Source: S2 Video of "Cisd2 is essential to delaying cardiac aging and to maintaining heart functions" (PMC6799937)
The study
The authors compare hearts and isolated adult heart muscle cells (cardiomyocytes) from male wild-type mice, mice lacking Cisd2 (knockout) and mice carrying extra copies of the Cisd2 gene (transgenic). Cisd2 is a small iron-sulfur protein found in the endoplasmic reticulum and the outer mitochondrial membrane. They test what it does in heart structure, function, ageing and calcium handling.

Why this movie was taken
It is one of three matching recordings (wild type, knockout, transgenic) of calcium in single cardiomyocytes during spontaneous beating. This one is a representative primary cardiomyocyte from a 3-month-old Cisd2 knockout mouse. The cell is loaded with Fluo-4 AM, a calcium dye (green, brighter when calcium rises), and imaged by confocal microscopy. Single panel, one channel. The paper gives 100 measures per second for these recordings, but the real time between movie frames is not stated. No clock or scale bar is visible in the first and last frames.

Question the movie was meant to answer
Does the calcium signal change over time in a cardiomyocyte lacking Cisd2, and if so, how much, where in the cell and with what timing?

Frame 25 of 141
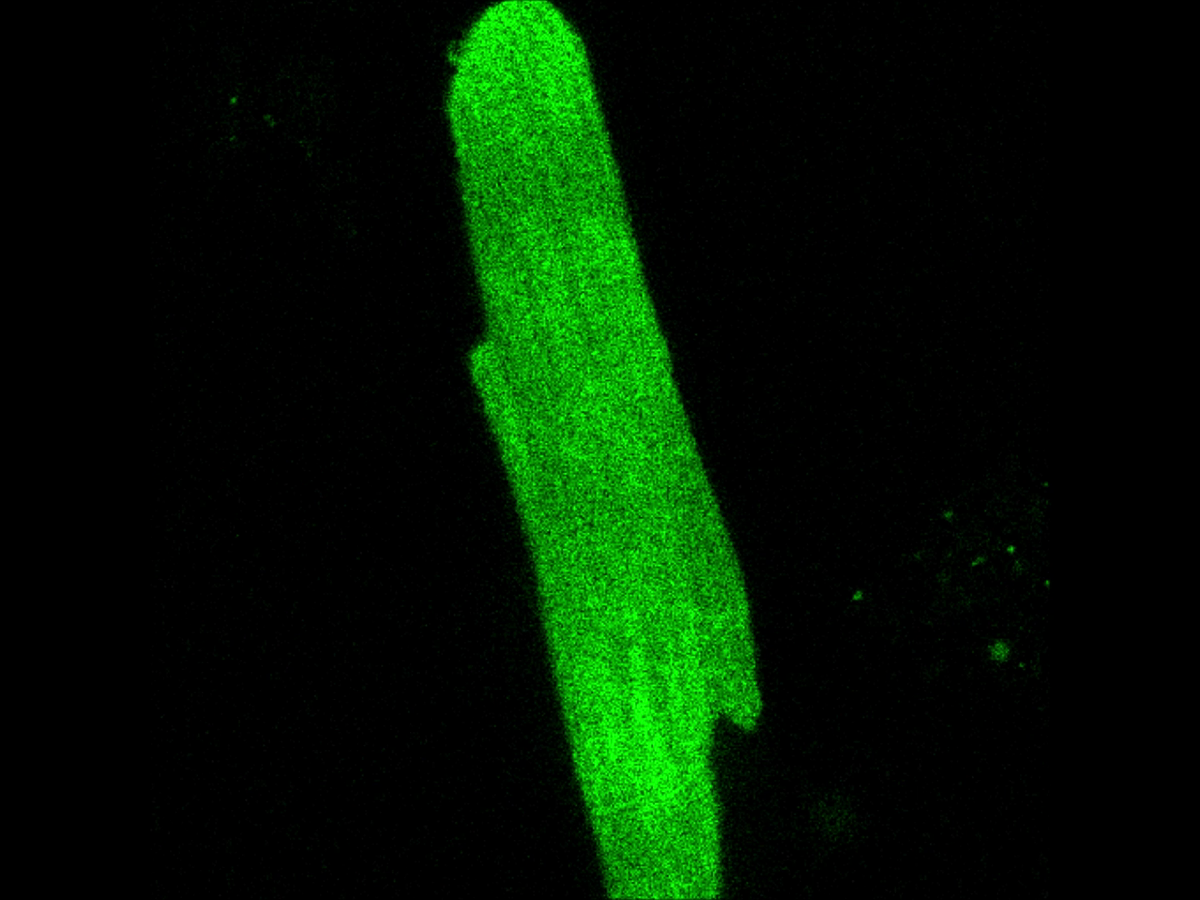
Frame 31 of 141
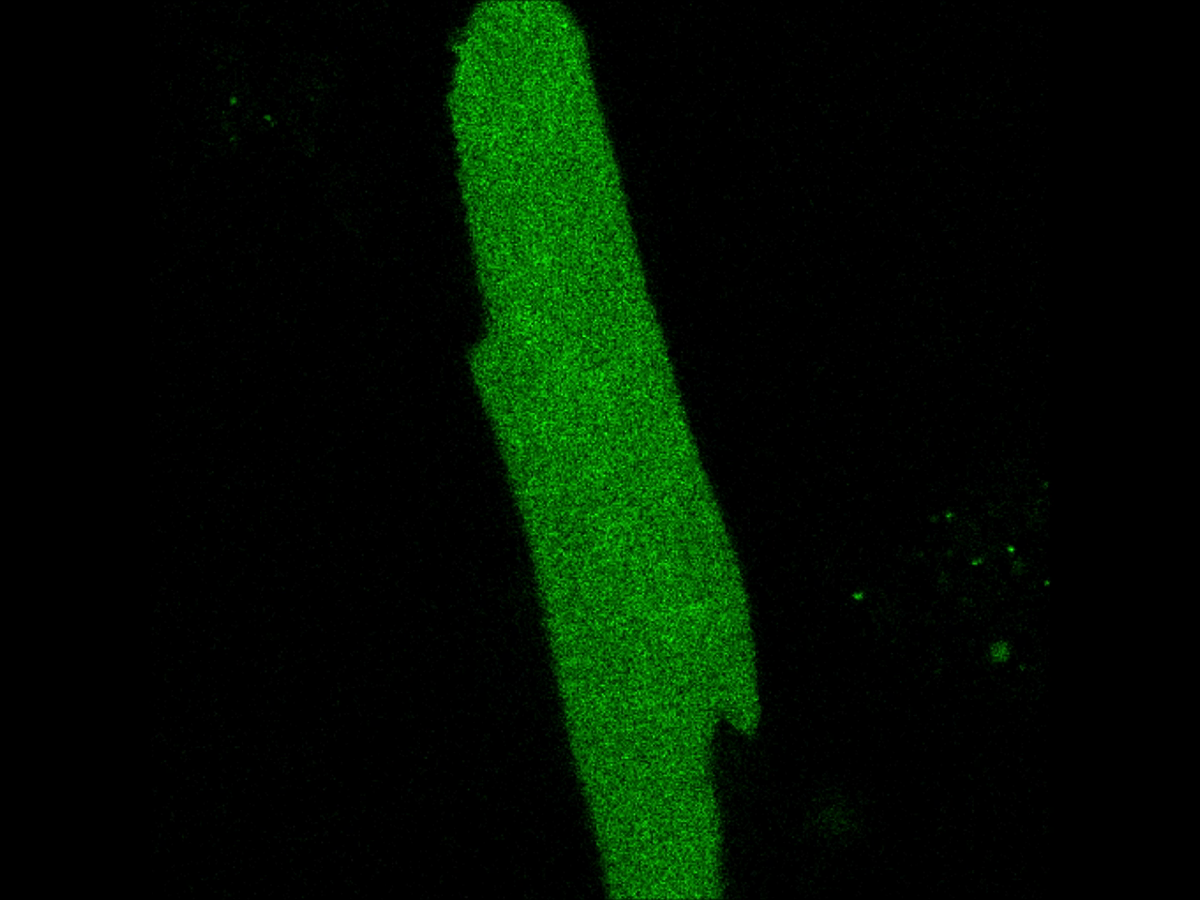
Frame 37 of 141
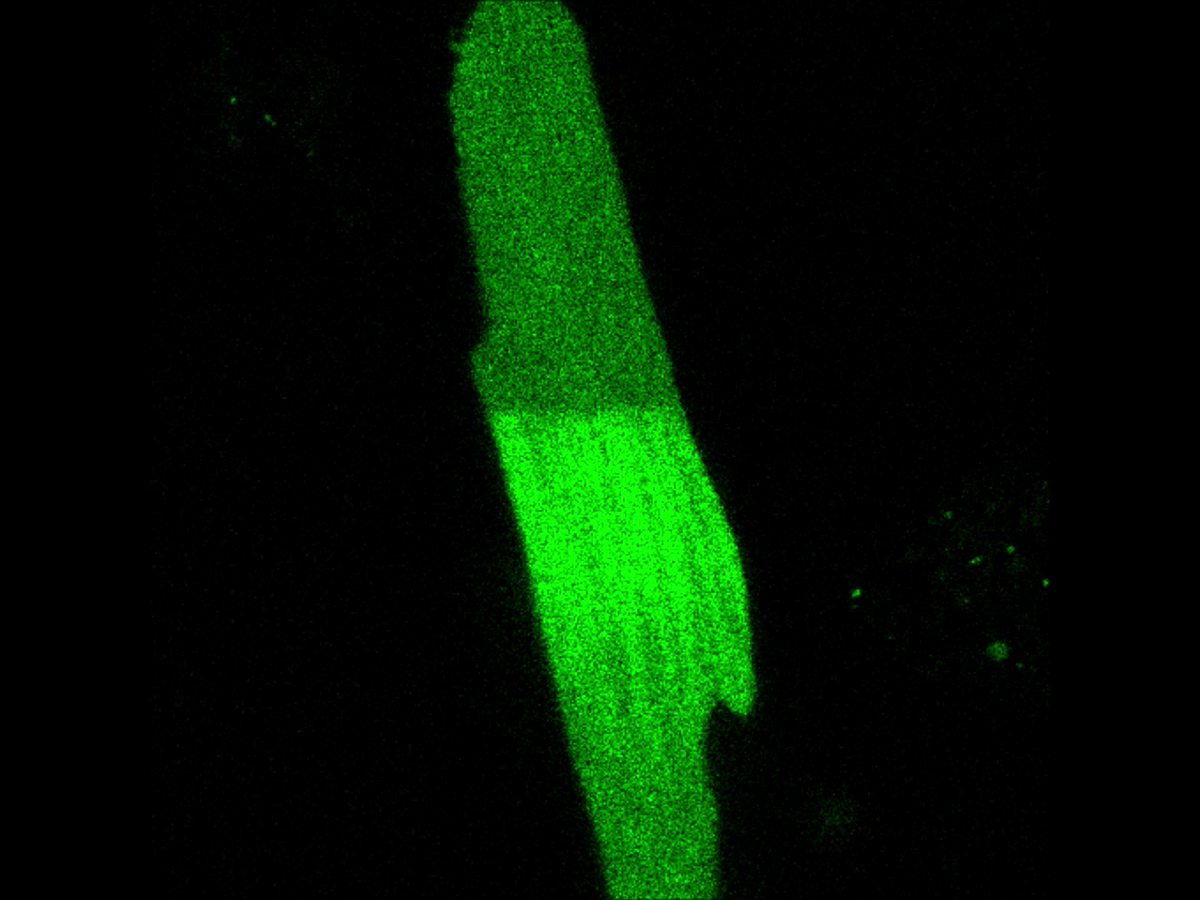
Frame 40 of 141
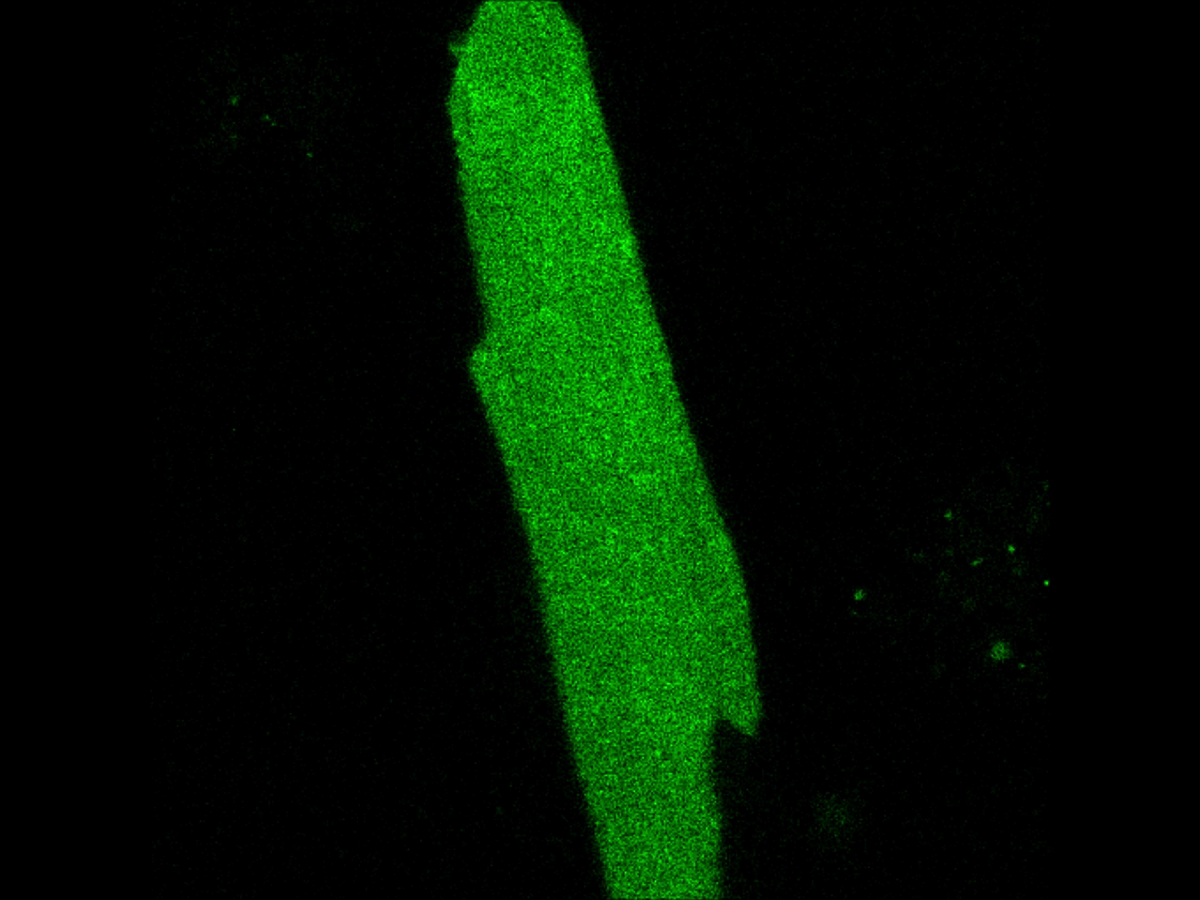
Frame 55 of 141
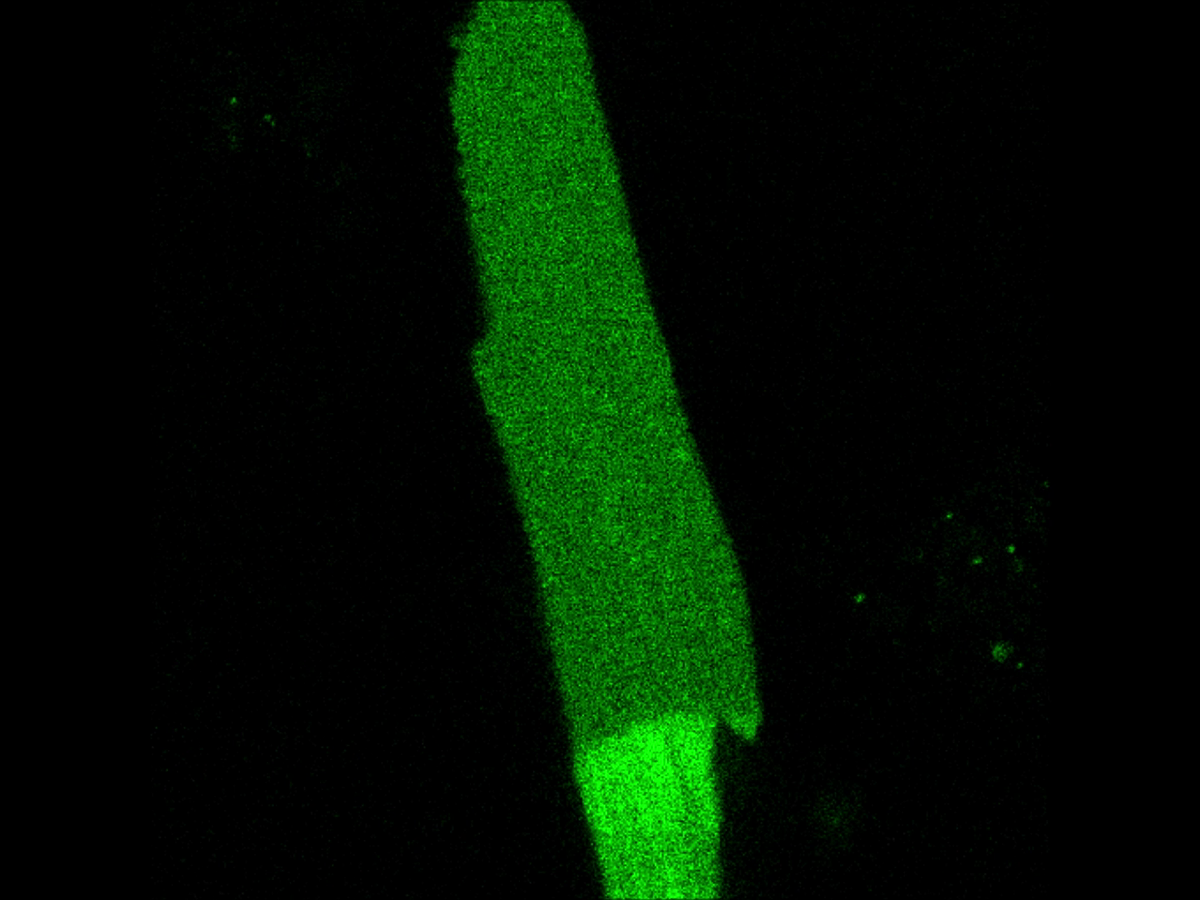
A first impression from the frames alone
Calcium rises again before recovery, often swapping brightness between the two ends. After four of the first six large releases, Fluo-4 brightens again in a region that was dim or already recovering: 25 to 28, 58 to 64, 82 to 87 and 100 to 103. Slow removal cannot brighten a recovering region, so new release or entry is needed. The raised region changes between upper and lower cell from scan to scan. That fits waves reflecting or travelling, but also weaker whole-cell releases caught partway through a downward scan. In event 4 the new release seems to start near the end of the scan shown at 82, roughly one and a half scans after the first jump. Event 5 re-releases at a broadly similar delay. A repeatable delay would suggest recovery from refractoriness or an afterdepolarisation. The notes report that the wild-type cell showed far fewer consecutive raised scans, but that is one cell per genotype.

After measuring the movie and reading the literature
Calcium rises twice per beat in one cell
In the single filmed heart cell lacking Cisd2, calcium brightened again before recovering in 4 of 7 spontaneous releases (a full peak, fall and second peak in the same spot was seen in only 1), against 0 of 10 in one normal cell and at most 1 of 14 in one cell with extra Cisd2; the cause is untested.

First, what could not be tested. The movie has no voltage record, no stated scan time and one cell per genotype, so neither the cause nor a role for Cisd2 is established.

A heart cell normally clears calcium between beats and releases no more until the next trigger. In this Cisd2-knockout cell, 4 of 7 large releases are followed by a second brightening before rest is reached. The movie holds 47 real scans, each shown three times and read from top to bottom. Part of the brightness swap between ends comes from that slow reading, so I compared each place with itself one scan later.

Rows then rise from about 1.3-1.4 times rest to 1.7-2.06 after events 1, 3, 4 and 5, against noise near 0.03. The count holds across thresholds when a small part of the cell must rise, and falls to 3 or 2 of 7 when a tenth must rise. Only event 3 shows the whole sequence in one place: 2.04, 1.37, 1.71, 1.07 in ten blocks. In events 4 and 5 the upper rows were still at rest one scan earlier, so their first peak is inferred. Events 2 and 6 decay and event 7 is cut off. Saturation, baseline drift and shape change do not explain the rises.

The wild-type cell showed 0 of 10, the transgenic cell at most 1 of 14 and none at the strictest setting. A looser row test does flag both, mainly through early patches and late wave arrival.

The best reading is secondary release during recovery. Event 4 rises at both ends almost together, favouring a cell-wide trigger; event 1 looks local, favouring a wave. Delays run from about 0.85 to 1.39 scans, so a repeatable delay is not supported. Double events followed longer rests in five usable cases, but event 7, after a long rest, showed no rise before the movie ended.

The paper does not report this. Figure 4A shows single peaks on a plateau, unlike this cell; Figure 2 shows premature beats and long QTc in the animals. The nearest work opened is a ryanodine receptor mutant mouse with late sparks and afterdepolarisations after pauses. A SERCA2-knockout mouse seldom shows them, which speaks against slow pumping alone. What remains new is one sighting in one cell, worth checking in the authors' line scans of 13-18 cells per genotype.

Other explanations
1. Calcium waves travelling, reflecting or re-entering with no membrane event, about 30%. For: local patches precede events 1 and 4-6; WT and TG cells show waves; event 1 looks local; event 7's primary is not simultaneous along the cell. Against: near-simultaneous ends in event 4; second rises fill the cell width.

2. Incomplete first release, or late arrival in rows that only look recovered, plus slow scanning, about 10%. For: events 4 and 5 upper rows show 1.05, 1.35, 1.8-2.0, the shape of late arrival also seen in 1 of 14 TG events. It explains much of the end-to-end swap. Against: cannot explain event 3; events 2 and 6 show about the same 1.3 level in upper rows and then decay.

3. A closely spaced second ordinary beat, about 8%. Against: mostly weaker, and starts before recovery.

4. Slow removal alone, bleaching, motion or saturation, about 2%. Against: checks.

Separate question, loss of Cisd2 versus one stressed or damaged cell: cannot tell with 1 cell per genotype.

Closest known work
All read as keyword passages, not in full.

Nearest, PMC7619069 (opened): RyR2-R420Q mouse ventricular myocytes; EADs in about 50% of cells after a pause under isoproterenol, with late calcium sparks and delayed recovery of the transient. Same: extra release during decline, mouse ventricle, possible pause effect. Differs: another gene, paced cells, isoproterenol, voltage recorded. Left as new: only the sighting of re-release in 1 spontaneously active Cisd2-knockout cell.

PMC5796647 (opened): late sparks and ripples in rabbit, explained by recovery from refractoriness. Differs: microscopic events that slow decline.

PMC6428569 (opened): low SERCA2 function in Tbx5-deficient mouse atrial cells with EADs and DADs, rescued by phospholamban loss. Differs: atrial.

PMC8546347 (opened): SERCA2-knockout mice seldom show EADs. This speaks against low SERCA alone as the cause.

PMC3857829 (opened): mitochondrial depolarisation increases waves, DADs and triggered action potentials in mouse myocytes under high calcium.

PMC8583758 (opened): Cisd2 overexpression in old heart; passages read show no secondary release.

PMC7007549 (abstract only): late sparks and EADs in failing cells.

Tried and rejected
- Reading frames as snapshots: rejected, each scan is shown three times and rows are sequential.
- Unfolded trace alone: rejected, it mixes place and time; same-row and same-block tests used.
- Row test with loose limits: flags WT and TG as well, because rows mix released and unreleased cell or include pre-lit patches; replaced by the block test with threshold checks.
- One fixed delay: not supported.
- A general claim of 4 clear double peaks: narrowed, since only 1 of 7 events shows the full sequence.
- Interval rule: kept only as a hint; event 7 does not support it.
- Double contractions in S4/S5: 60 and 96 frames at about three copies each, drifting length trace. Not a negative result.
- Converting scans to seconds from Fig 4A: not used.
- A guessed paper id opened an unrelated article; discarded.
- Searches for Cisd2 with secondary release or afterdepolarisation: no match.

